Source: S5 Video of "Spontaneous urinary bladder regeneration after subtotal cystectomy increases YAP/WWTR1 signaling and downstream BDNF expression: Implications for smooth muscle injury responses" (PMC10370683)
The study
The authors examine bladder regeneration and wound repair, testing YAP/WWTR1 and BDNF signalling in rat bladders after surgery and in scratched human bladder smooth muscle cell cultures. They also film mouse bladders kept in organ culture.

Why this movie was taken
It is part of the ex vivo work on whole tissue. A bladder from a 12-week-old mouse had 50–75% removed (ex vivo subtotal cystectomy) and the rest sutured. The caption says it was stained with CFSE, a green dye meant to label all cells generally; other movies in the set used AAV6-GFP injected into the bladder wall, and the sparse bright cells here leave the label slightly uncertain. Green shows labelled cells, not a signalling activity. Spinning disk confocal time-lapse; the large panel is the main view, with narrow side-view strips along the top and left. Scale bars 44 µm (main and top) and 16 µm (left). Bladders were followed overnight; the frame interval is not given and no clock is printed.

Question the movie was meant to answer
What, if anything, do labelled cells and the surrounding bladder tissue do over time after ex vivo cystectomy?

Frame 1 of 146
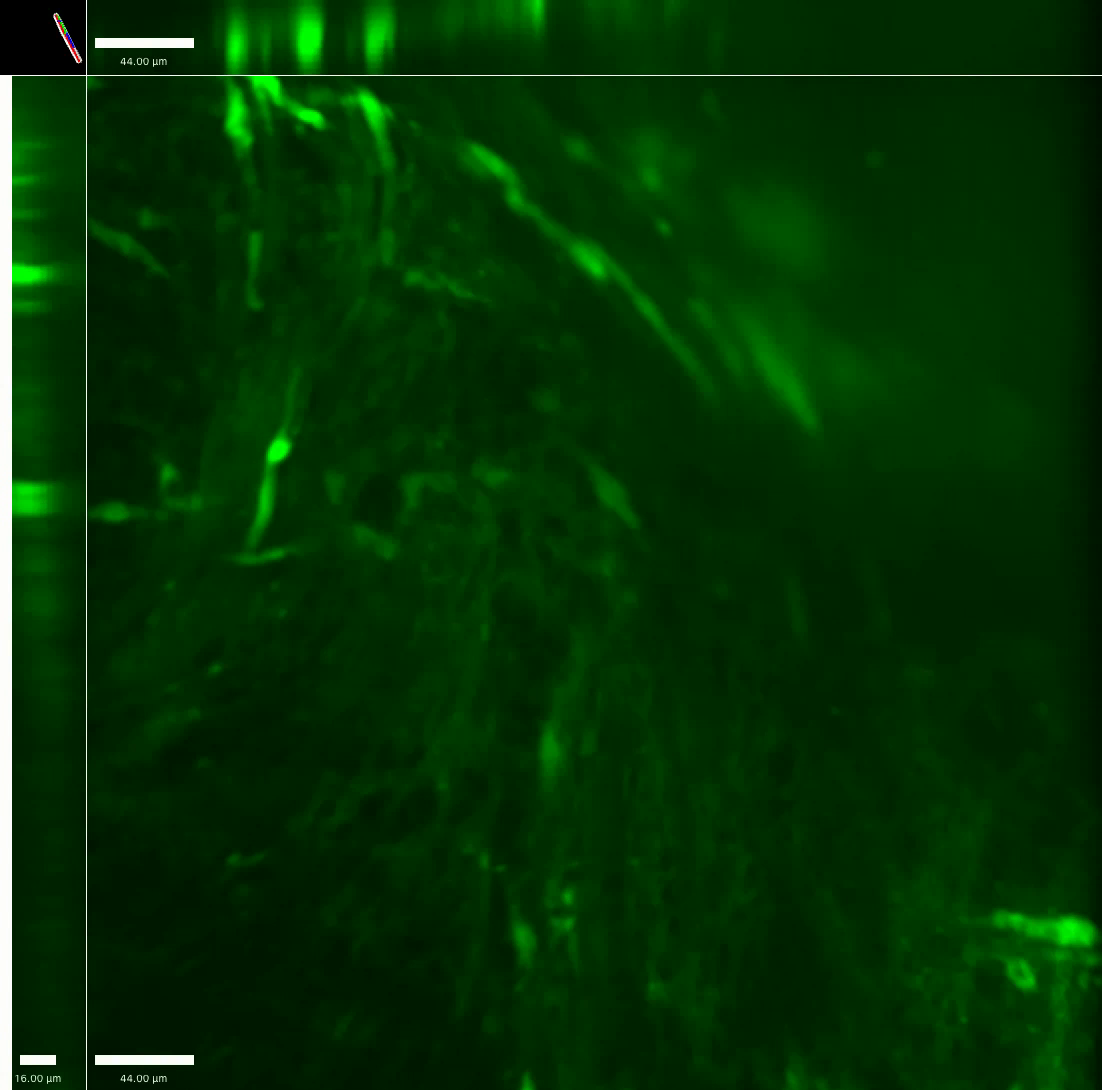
This is the wall of a mouse bladder kept alive in culture after most of the organ was cut away and the remainder sutured. In an intact bladder, urothelium lines the lumen, a lamina propria of fibroblasts, vessels and nerves supports it, and interwoven detrusor smooth muscle bundles stretch during filling and contract to void. After subtotal cystectomy in living rodents, the remnant can regrow. Without blood flow, urine filling or central nerve input, this culture tests what the wall's own cells can still do: migrate, change shape, divide, or contract the tissue.

At the start, the labelled cells are mostly slender and spindle-shaped, lying within a dim, fibrous wall whose strands run in loose bundles. One has a rounded body with a tapering process, roughly 80 µm in all; a thin strand with swellings extends about 150 µm, perhaps several cells end to end. Smooth muscle cells, fibroblasts or interstitial cells would fit these shapes, and the long strand could also be a small vessel or nerve; the label cannot separate them. Only scattered cells are bright, so dye uptake was uneven or the label is AAV6-GFP. The wall appears to curve out of focus beside the long strand. No wound edge is identifiable, and one frame cannot show movement.

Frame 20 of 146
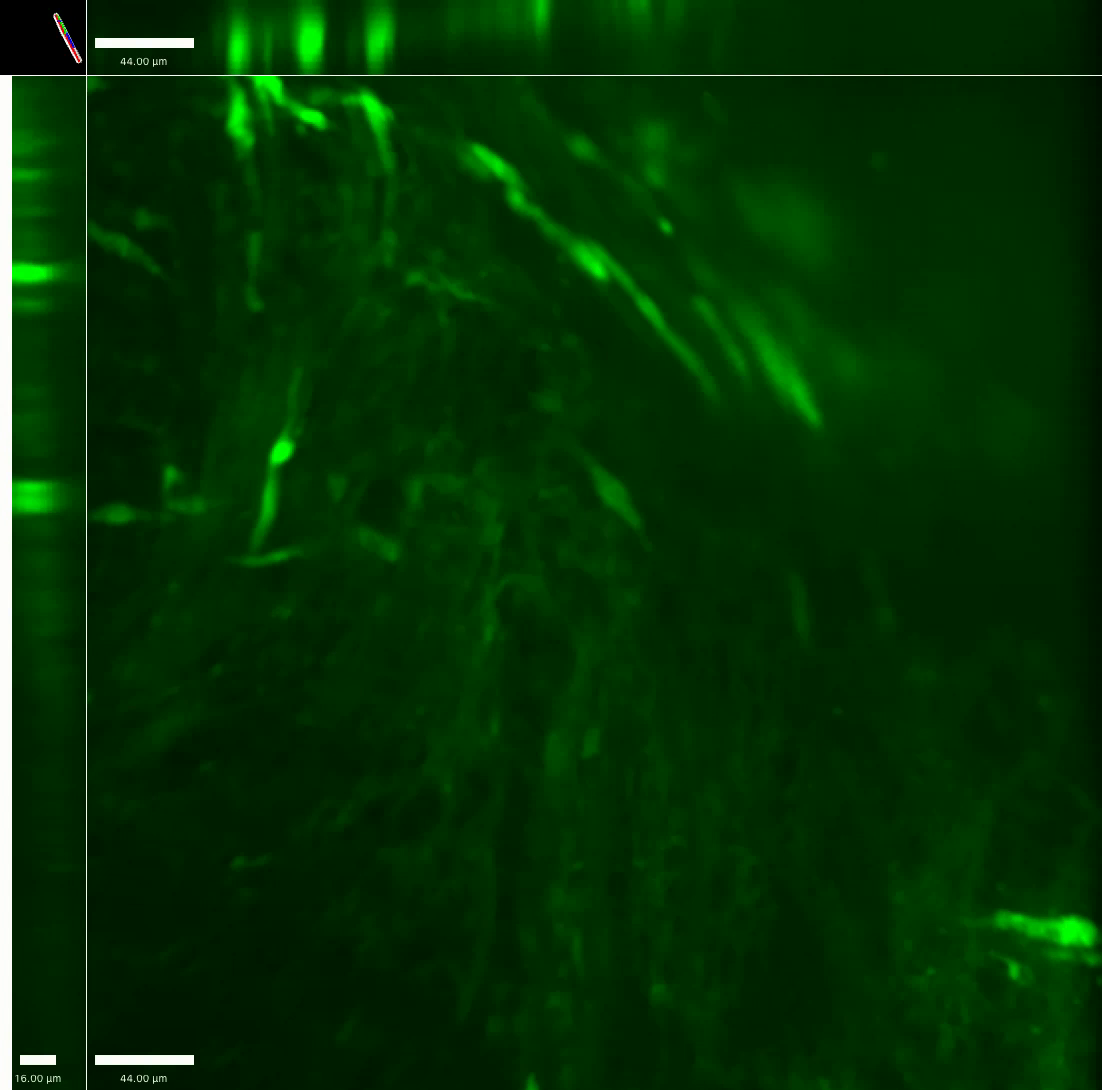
The remnant wall is losing labelled cells abruptly, most likely because some are dying. In the deeper fibrous region a spindle-shaped cell holds its brightness for thirteen frames, then goes dark by frame 15 together with its processes and nearby beads, while the fibres around it stay. Two small round bodies beside it dim over frames 3–6. Next to the far marginal cell, one of two joined bodies empties by frame 6 and leaves a faint outline beside its still bright partner. At frame 19 two more cells, one of them a spindle nearer the middle, dim within a single frame.

Such steps, with outlines left in place and neighbours unchanged, fit membrane rupture and release of a cytoplasmic label better than cells drifting out of focus. CFSE attaches to proteins inside the cell (PMC6446909), and GFP is also mainly cytosolic, so either would leak. No death marker is present; surgery, lost blood supply or light exposure could be the cause.

The surviving spindle cells and beaded strand keep their shapes and are carried about 1–2.5 µm with the tissue. The wall also moves slowly in depth: the side view shifts by about 1 µm, the strands sharpen and a curved structure emerges. No labelled cell visibly crawls or divides.

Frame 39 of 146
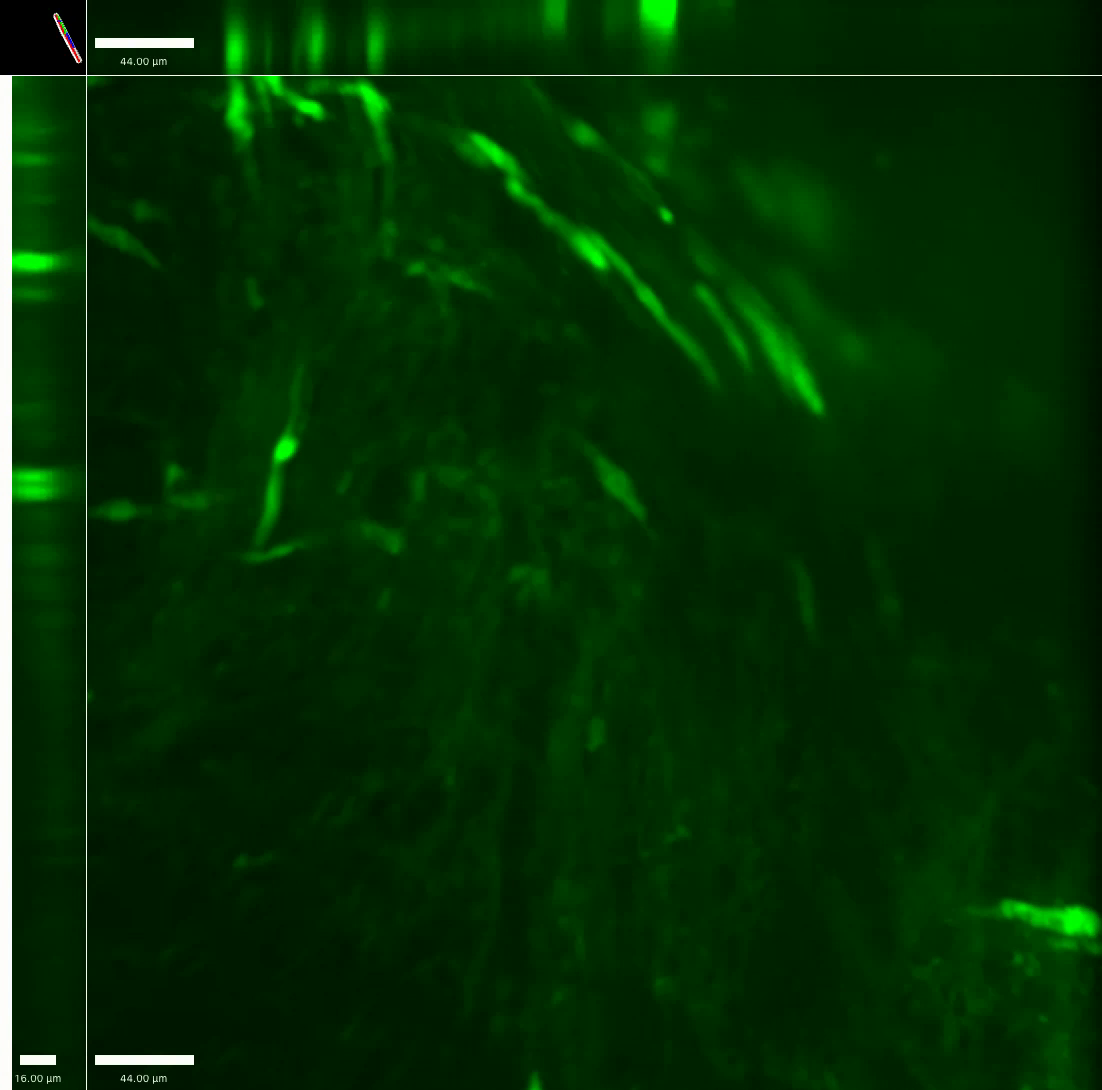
The remnant wall is beginning to shear, and another labelled cell is lost near its far margin. Cells around the rounded-body spindle cell move about 2–3 µm, while the central spindle cell, the beaded strand and the far marginal cell move about 4–6 µm. The gap from the rounded-body cell to the cells above it widens by about 2%, a stretch as large as the accompanying half-degree turn, so the tissue is not turning as a rigid piece. Its surviving cells are still carried.

The remaining bright body beside the far marginal cell, which had kept a thin process, drops to a faint outline in one frame, at frame 33. Its emptied partner remains visible in place, so sudden loss of cytoplasmic label, probably membrane rupture, fits better than tilt.

Slow depth movement continues separately. The strands beside the beaded one sharpen, and the thin process running to a small bright bead becomes clearer. The strong signal entering the depth view is a strand sliding sideways into that slice, so it says little about depth. The drift is gradual, without twitching. Relaxing or swelling tissue, sutures pulling, or settling could all cause it; slow muscle tone remains possible. No cell visibly divides.

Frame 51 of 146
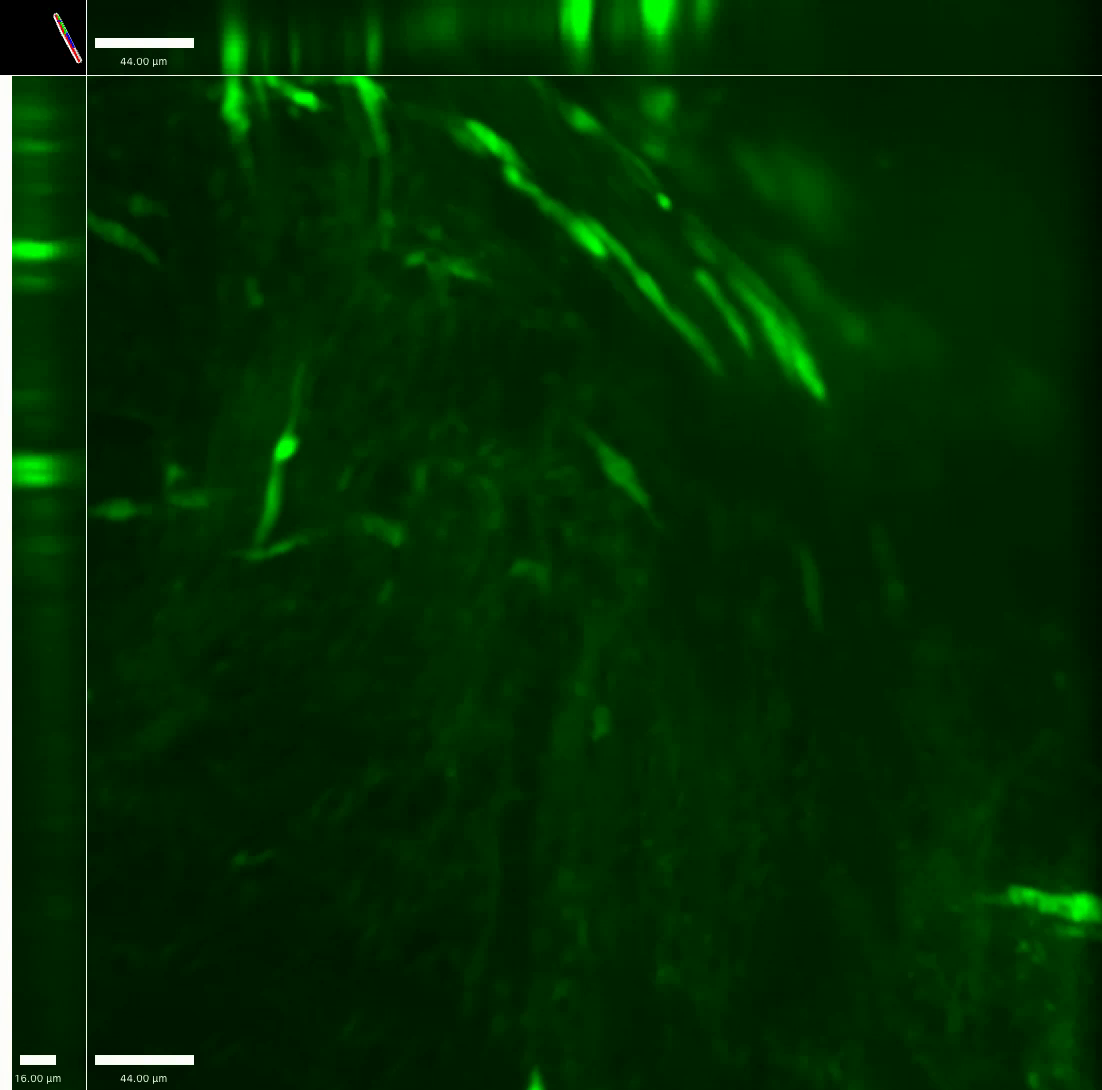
The remnant wall is shearing about twice as fast per frame, with its labelled cells still carried passively. The rounded-body spindle cell and the cells beside it are nearly still, moving 0.3–1.5 µm, while the central spindle cell and the beaded strand move about 6 µm, and the outer strands and far marginal cell about 7 µm. A rigid turn would carry the far cell, some 400 µm away, considerably farther than the strands, so a block of wall is instead sliding past a resistant region. The gap from the resistant region to the cells above it widens by another 1–2%, as stretch across that boundary. Spacings within the outer block change by less than 1%, so broad detrusor shortening is unlikely.

The motion is steady, without twitching. Simple elastic recoil or settling should slow with time, so the speed-up hints at a changing load, perhaps a loosening suture, swelling, or slow muscle tone elsewhere in the organ.

The central spindle cell brightens and shows its tapered ends more clearly as it comes slightly closer to focus. The small branched, curved body below it loses its lower branches in one frame, at frame 45, while its upper arc stays bright. That selective step suggests sudden loss of label from part of a cell or from one of several overlapping cells, rather than tilt.

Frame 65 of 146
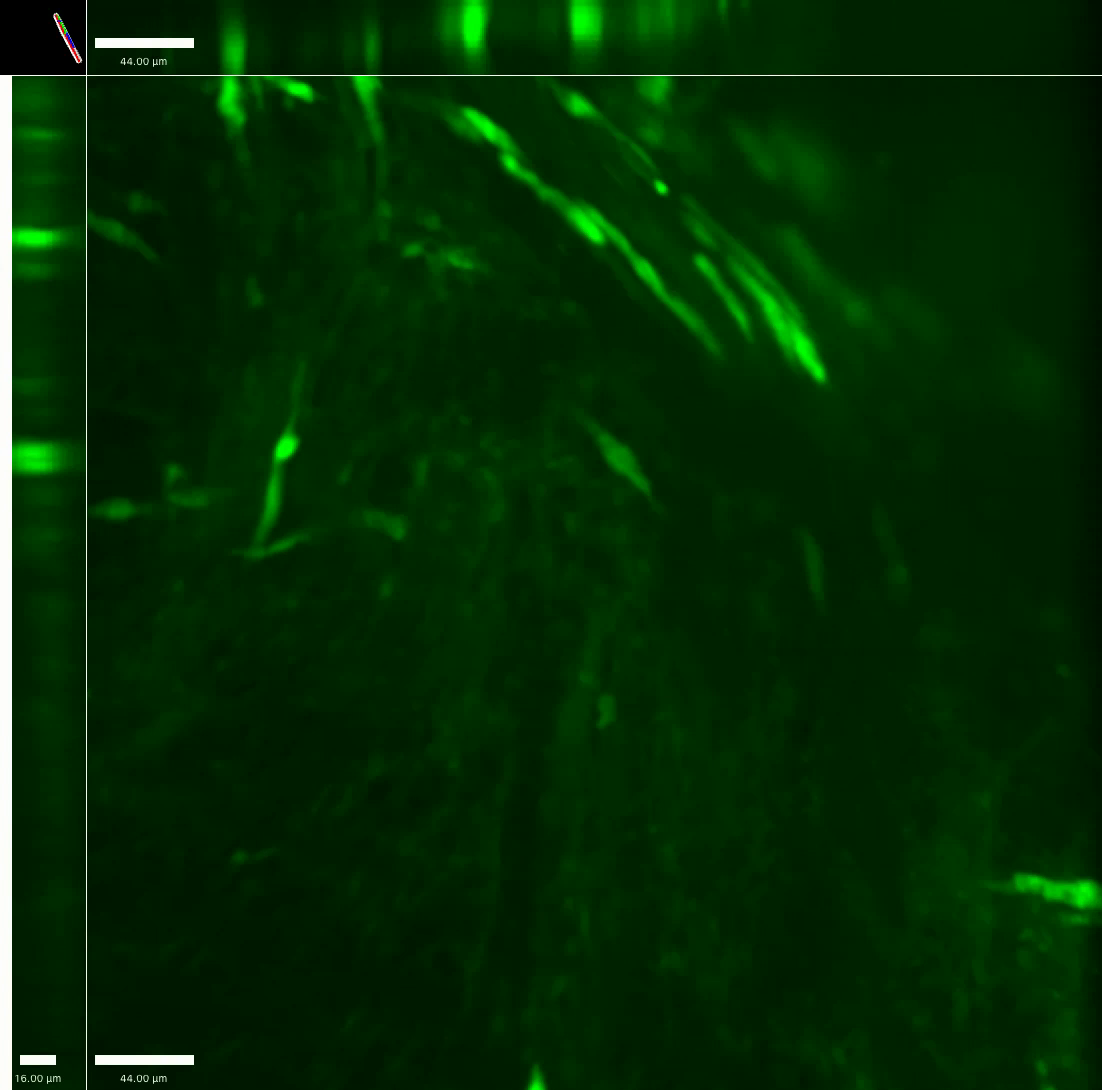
The remnant wall continues to deform by shear, with one region nearly held in place while the tissue beside it slides past, and its labelled cells ride along. The rounded-body cell moves only about 0.6 µm and cells a short distance away move about 3–4 µm. The central spindle cell, the strands and the far marginal cell all shift roughly 5–7 µm in a similar direction.

Beyond the resistant region, spacings change by only about 1%, so a coherent block of wall is moving. The gradient falls between the two spindle cells, where loosely coupled muscle bundles or matrix may be yielding. The resistance could come from a suture, dish contact or stiffer tissue.

The pace is steady and no longer accelerating, without twitching, so a sustained pull, swelling or slow muscle tone all remain possible. What was left of the small curved body below the central spindle cell disappears in a single frame, at frame 52, while the fibres around it stay. A passage through focus should have been gradual, so this is more likely another sudden loss of label, perhaps by membrane rupture. No surviving labelled cell visibly crawls, divides or reshapes.

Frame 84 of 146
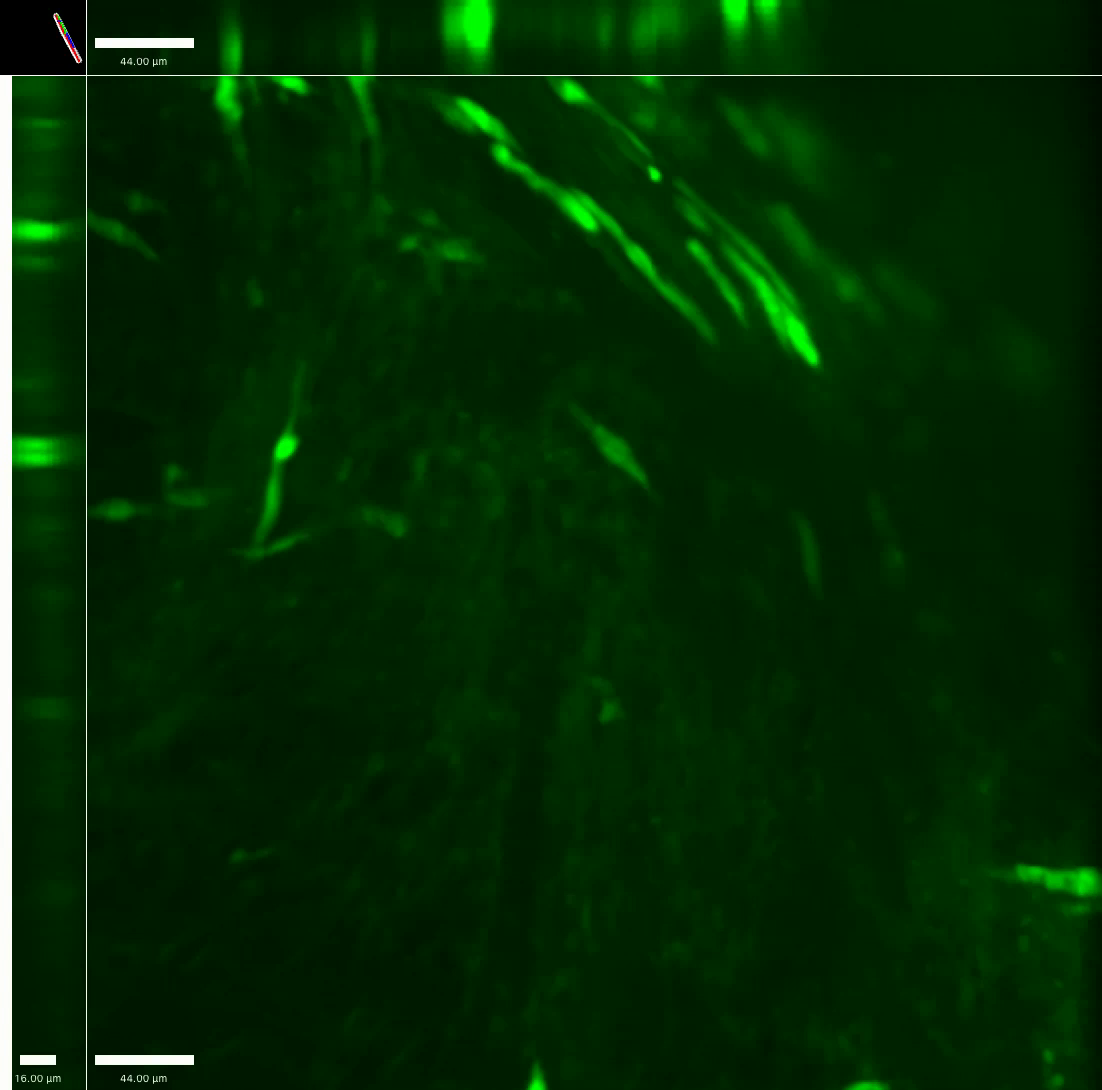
The outer block of the remnant wall keeps sliding past the resistant region with its cells carried along, but the slide is slowing. The central spindle cell, the strands and the far marginal cell move about 5–7.5 µm, as far as over the previous, shorter interval. The rounded-body cell does not move, and cells at the lower edge below the central fibres shift by little more than half a micrometre, so the resistant zone is broad.

The yielding zone narrows by about 2% between the two spindle cells, while the gap from the central cell toward the strands widens slightly, as expected when tissue shears. Slowing fits viscoelastic relaxation, in which matrix and muscle bundles gradually release a load; fading muscle tone could look the same. Strands at the curved outer margin become a little sharper, probably from continued tilt.

One small structure is an exception to this passive transport. A pair of labelled bodies in the central fibrous region rides with the tissue until about frame 77, then rearranges: the round upper body becomes an oblique rod pointing at the lower one, which becomes shorter and broader. An actively reshaping small cell, a dying cell, or local tilt could do this. The larger spindle cells keep their shapes, with no visible crawling or division.

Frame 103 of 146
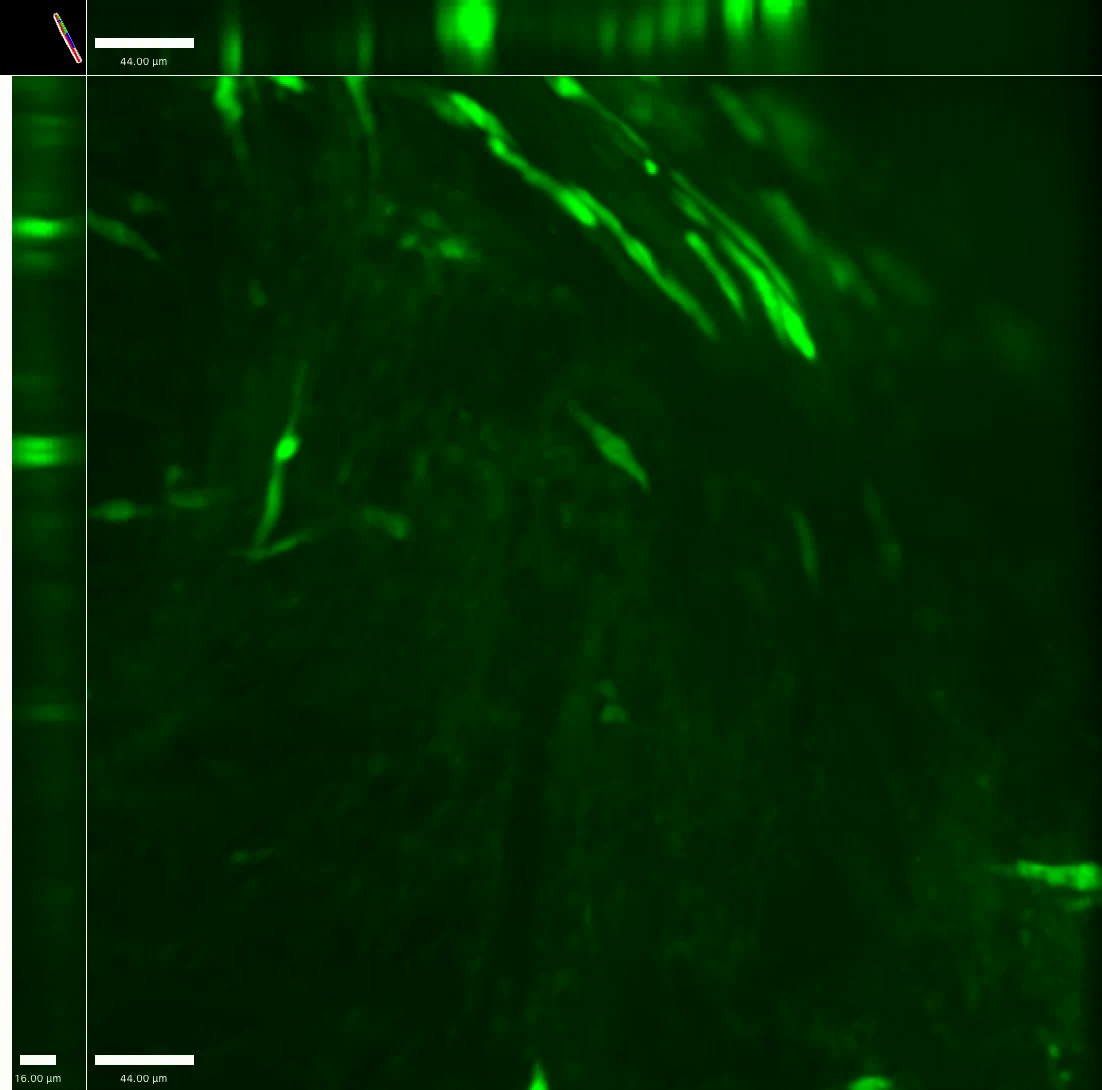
The sliding block of the remnant wall is coming closer to rest, and its larger cells are still carried rather than moving themselves. The strands shift about 3–4 µm and the far marginal cell about 2 µm, roughly half the previous distance over the same number of frames, while the rounded-body cell stays within 0.5 µm. This second slowing strengthens viscoelastic relaxation, though fading muscle tone still fits.

The central spindle cell has essentially stopped, so the boundary of the shear now lies between it and the beaded strand, and the gap between them widens by nearly 3%. The strands keep their length as they slip obliquely past it, as bundles might if the matrix between them yields.

The small pair of labelled bodies in the central fibrous region keeps changing while the tissue around it is nearly still. Its lower body spreads and shifts about 2–2.5 µm, and its upper body moves closer. This is not transport by the wall, so a cell is probably reshaping, although local tilt is not excluded and one small structure cannot establish migration. Strands at the curved margin keep sharpening, supporting continued tilt. No cell visibly divides.

